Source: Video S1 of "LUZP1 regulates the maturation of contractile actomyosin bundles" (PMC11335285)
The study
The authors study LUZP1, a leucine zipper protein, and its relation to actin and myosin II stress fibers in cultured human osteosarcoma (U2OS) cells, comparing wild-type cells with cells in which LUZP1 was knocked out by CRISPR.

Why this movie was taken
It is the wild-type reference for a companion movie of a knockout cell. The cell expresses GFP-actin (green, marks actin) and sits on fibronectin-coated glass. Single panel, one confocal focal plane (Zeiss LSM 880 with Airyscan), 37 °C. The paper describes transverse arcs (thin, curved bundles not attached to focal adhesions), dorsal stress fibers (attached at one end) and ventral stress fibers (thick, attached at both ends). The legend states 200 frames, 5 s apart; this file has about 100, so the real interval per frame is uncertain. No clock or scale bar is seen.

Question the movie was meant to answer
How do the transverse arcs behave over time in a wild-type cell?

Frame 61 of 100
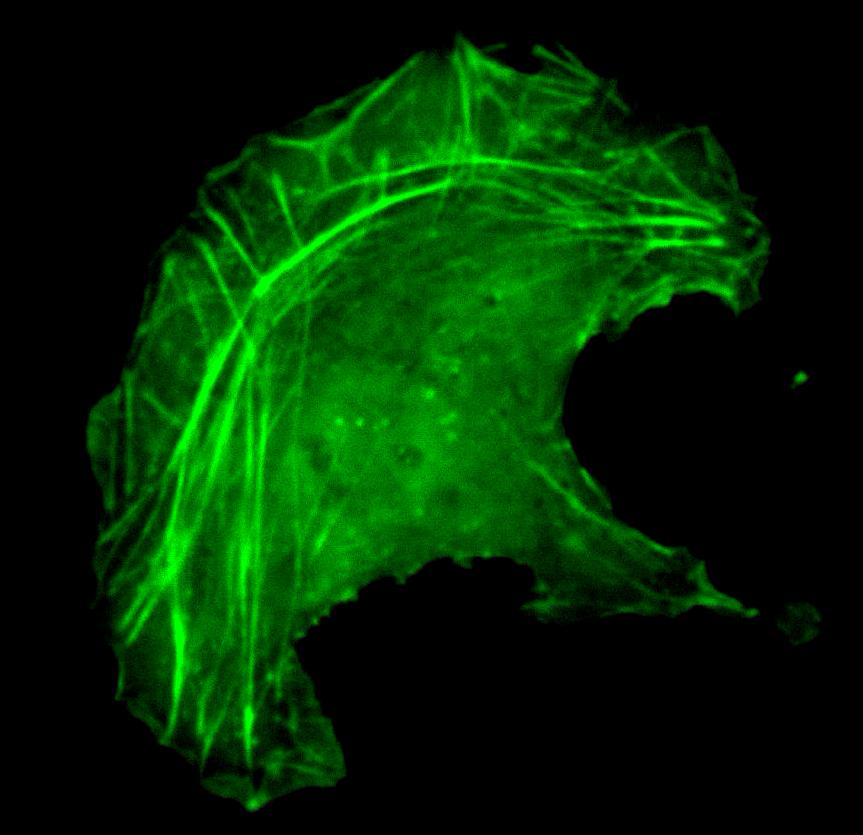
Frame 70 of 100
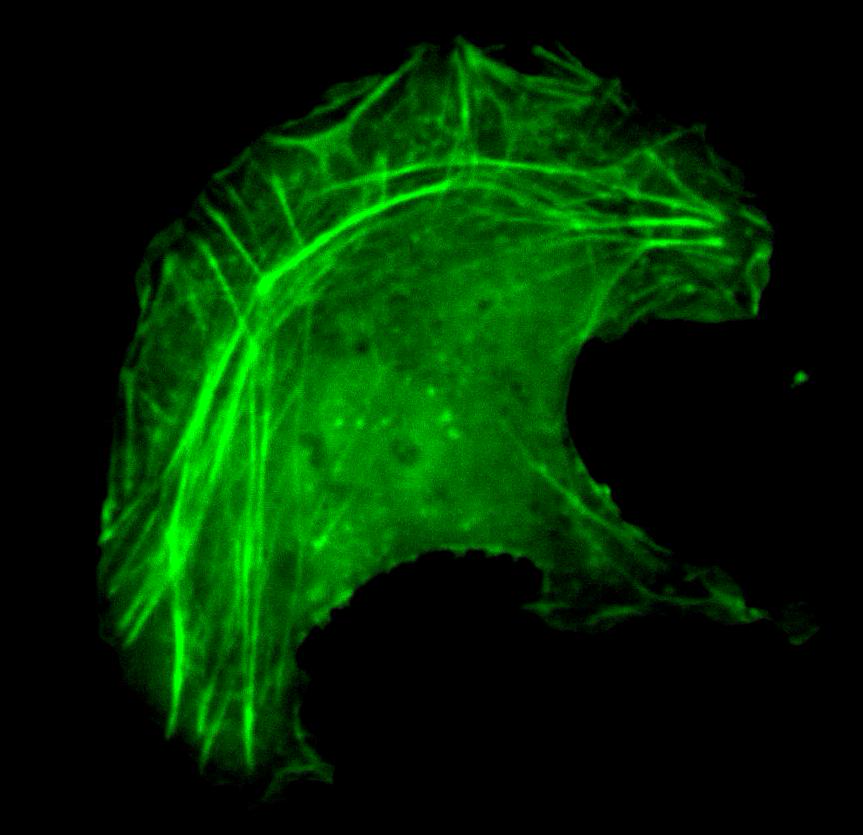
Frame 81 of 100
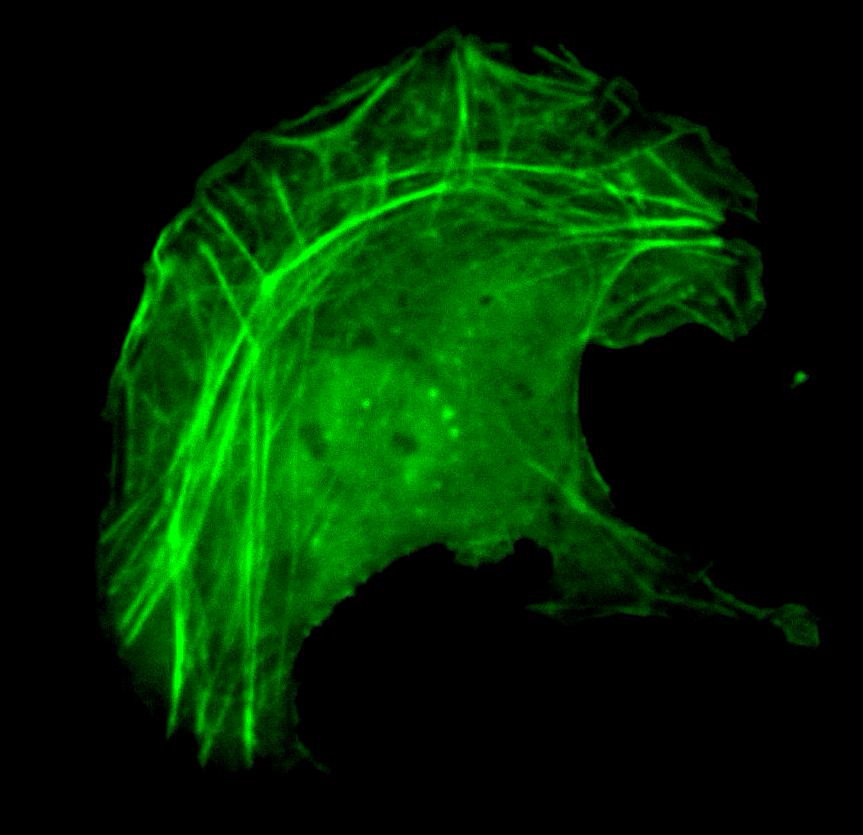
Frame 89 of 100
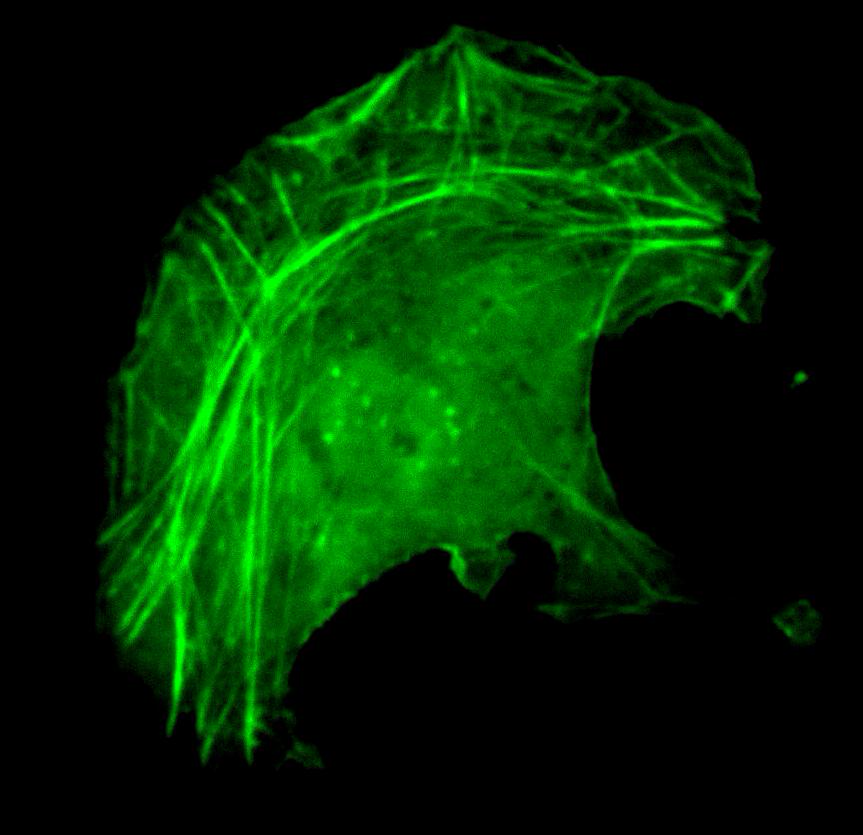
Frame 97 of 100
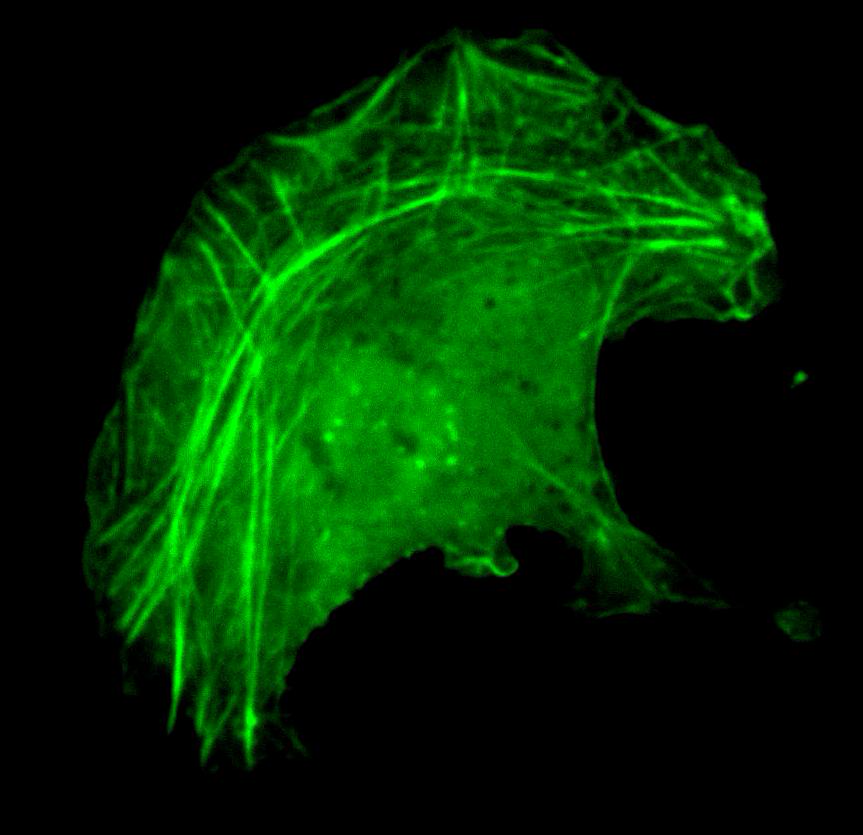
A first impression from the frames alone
An anchored thick fiber seems to change partner, from fine inner strands to a new oblique bundle. In early frames the lower of the two thick corner fibers continues inward as long, thin strands toward the cell centre. From about frame 60 a faint oblique strand links its inner end to the rear notch. By 66-70 this strand is a clear bundle that curves smoothly into the thick fiber, and from 74-80 the two look like one bent, continuous fiber, while the older inner extensions are faint. The outer tip hardly moves throughout. The rear edge beyond the notch also becomes smoother and straighter. The anchored segment may therefore be kept while its contractile partner is replaced, giving an edge-parallel ventral-like fiber without a full arc-to-ventral path. Fiber assembly directly from the cortex is known in other work; the exchange at a fixed anchor is inference.

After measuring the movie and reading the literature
Anchored actin cable gains a side branch
At one corner of one cultured bone-cancer cell, a thick anchored actin cable gained a new side strand running to the cell's rear edge, but the timing does not fit a simple swap for its old inner strand, and whether another old strand stays attached is unsure.

This is one event at one corner of one wild-type cell. Depth, myosin, adhesion and force cannot be tested in a one-plane actin movie, and the one test that could show a retained inner partner came out inconclusive.

What is seen: two thick actin fibers end at the corner. A new oblique strand, about 6 um long, forms between the notch of the concave margin and the inner end of the lower fiber. Before frame 52 the brightest route between these points wanders over other strands; from frame 56 it is direct, and its weakest parts brighten fivefold by frame 86. Eight cytoplasm controls never match its continuity, although its median brightness clears all of them only at frame 71. The outer tip of the thick fiber stays put from frame 19 to 85. Bleaching, drift, splices and saturation do not explain it.

A simple swap fits poorly. The lower inner strand lost most of its contrast by frame 26, about 25 frames before the new strand began; only a remnant faded later, as the new strand grew. The upper inner strand is still visible late, though weaker. Whether it belongs to this fiber is unsure: contrast across the gap is low, and routes to the upper thick fiber are stronger. I therefore withdraw the claim of a definite Y-junction, and exchange stays possible at about one in five.

The simplest reading is that thin strands of the corner lamella condensed and fused with an anchored fiber. Such strands fill the zone beforehand and one faint band drifts toward the fiber, but none could be followed throughout. Fusion of thin strands into anchored fibers is established in these cells. A focus change is a live rival, since the nucleus clears late in the movie, although debris and corner fibers stay equally sharp.

The rear edge flattens about threefold after frame 67 while moving outward. The strand reaches half strength at frame 69 and the flattening at 73, but curvature first increased while the strand formed, and the correlation is modest. One event shows order, not cause.

It did not repeat, by eye, at the cell's other fiber-rich corner or in the knockout movie, which lacks a comparable corner. The source paper shows this cell but enlarges another region; its fixed cells show side bundles only as an end state. What is left as new is a place and a geometry, seen once. A z-stack with myosin and paxillin, then cutting each arm, would decide it.

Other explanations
1. PARTNER EXCHANGE at a fixed anchor (about 20%; raised after). For: fixed outer tip, lower inner strand lost, its last remnant fading at f61-76 as the new strand thickens, and a weak link between the upper inner strand and this fiber. Against: most loss (30 to 8.5 by f26) comes ~25 frames before the gain, and the upper inner strand persists as an object with contrast 13-24.

2. FOCUS CHANGE or overlap at another height (about 15%). For: nucleus/cytoplasm ratio falls 1.16 to 0.92 and the lower-left lamella blurs or vanishes by f81. Against: debris size (rms 5.03 to 4.66) and corner-fiber sharpness (0.12-0.18) show no step at f52-56; the strand thickens progressively and steepens from ~50 to ~64 degrees. Debris is an insensitive focus test.

3. DE NOVO CORTICAL FIBER (about 10%). For: origin not followed. Against: in PMC7877910 such fibers form mainly under the nucleus, through myosin pulses, between their own adhesions; here the zone already holds strands.

4. Drift, duplicate frames, bleaching, saturation: excluded as cause. Mean 38-42, frame differences 3.4-4.6, 0.14% saturated; drift under 1 px.

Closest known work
Nearest: PMC4714978 (passages opened; U2OS, some GFP-actin live imaging). Same: thin arcs fuse into thick anchored fibers, often starting at dorsal-fiber junctions; fibers not under tension are disassembled; in Rif-TN cells long dorsal fibers sometimes bend or fuse with one from the opposite side. Left as new: only the place and geometry, a branch from an anchored corner fiber to the notch of a concave rear edge that then flattens, seen once.
PMC3718327 (review, passages opened): ventral fibers form from dorsal fibers plus arcs or from two dorsal fibers; other routes thought likely. Differs: no such corner branch in the passages read.
PMC7877910 (passages opened): cortical fibers without precursors; also cites splitting and interconnected networks. Differs: under the nucleus, own adhesions.
PMC8391736 (passages opened): concave U2OS contours carry actin arcs with radius tied to spanning distance. Differs: shape analysis on patterns, not birth of a branch.
PMC4352062 (passages opened): tension differs among fiber types; force only.
PMC3396643: abstract opening only.

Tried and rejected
Curve-template score as an onset measure: rejected, it also scores older strands at f1-33. Replaced by the free path, itself checked with 8 cytoplasm controls.

My earlier claim that the upper inner strand 'stayed joined to the end' and that the fiber became a definite Y: withdrawn. A check showed the tracker starting on another strand at f51 and f81-98 and only weak contrast across the gap.

Rear-edge ridge intensity: mostly negative, so no edge bundle is claimed.
Lower-left lamella sharpness ratio: invalid (near-zero mean); judged by eye.
First debris centroid: wrong window, redone in a check.
Second faint strand near x 590-600: contrast 3-9, already present at that level from ~f21; not counted as a repeat.

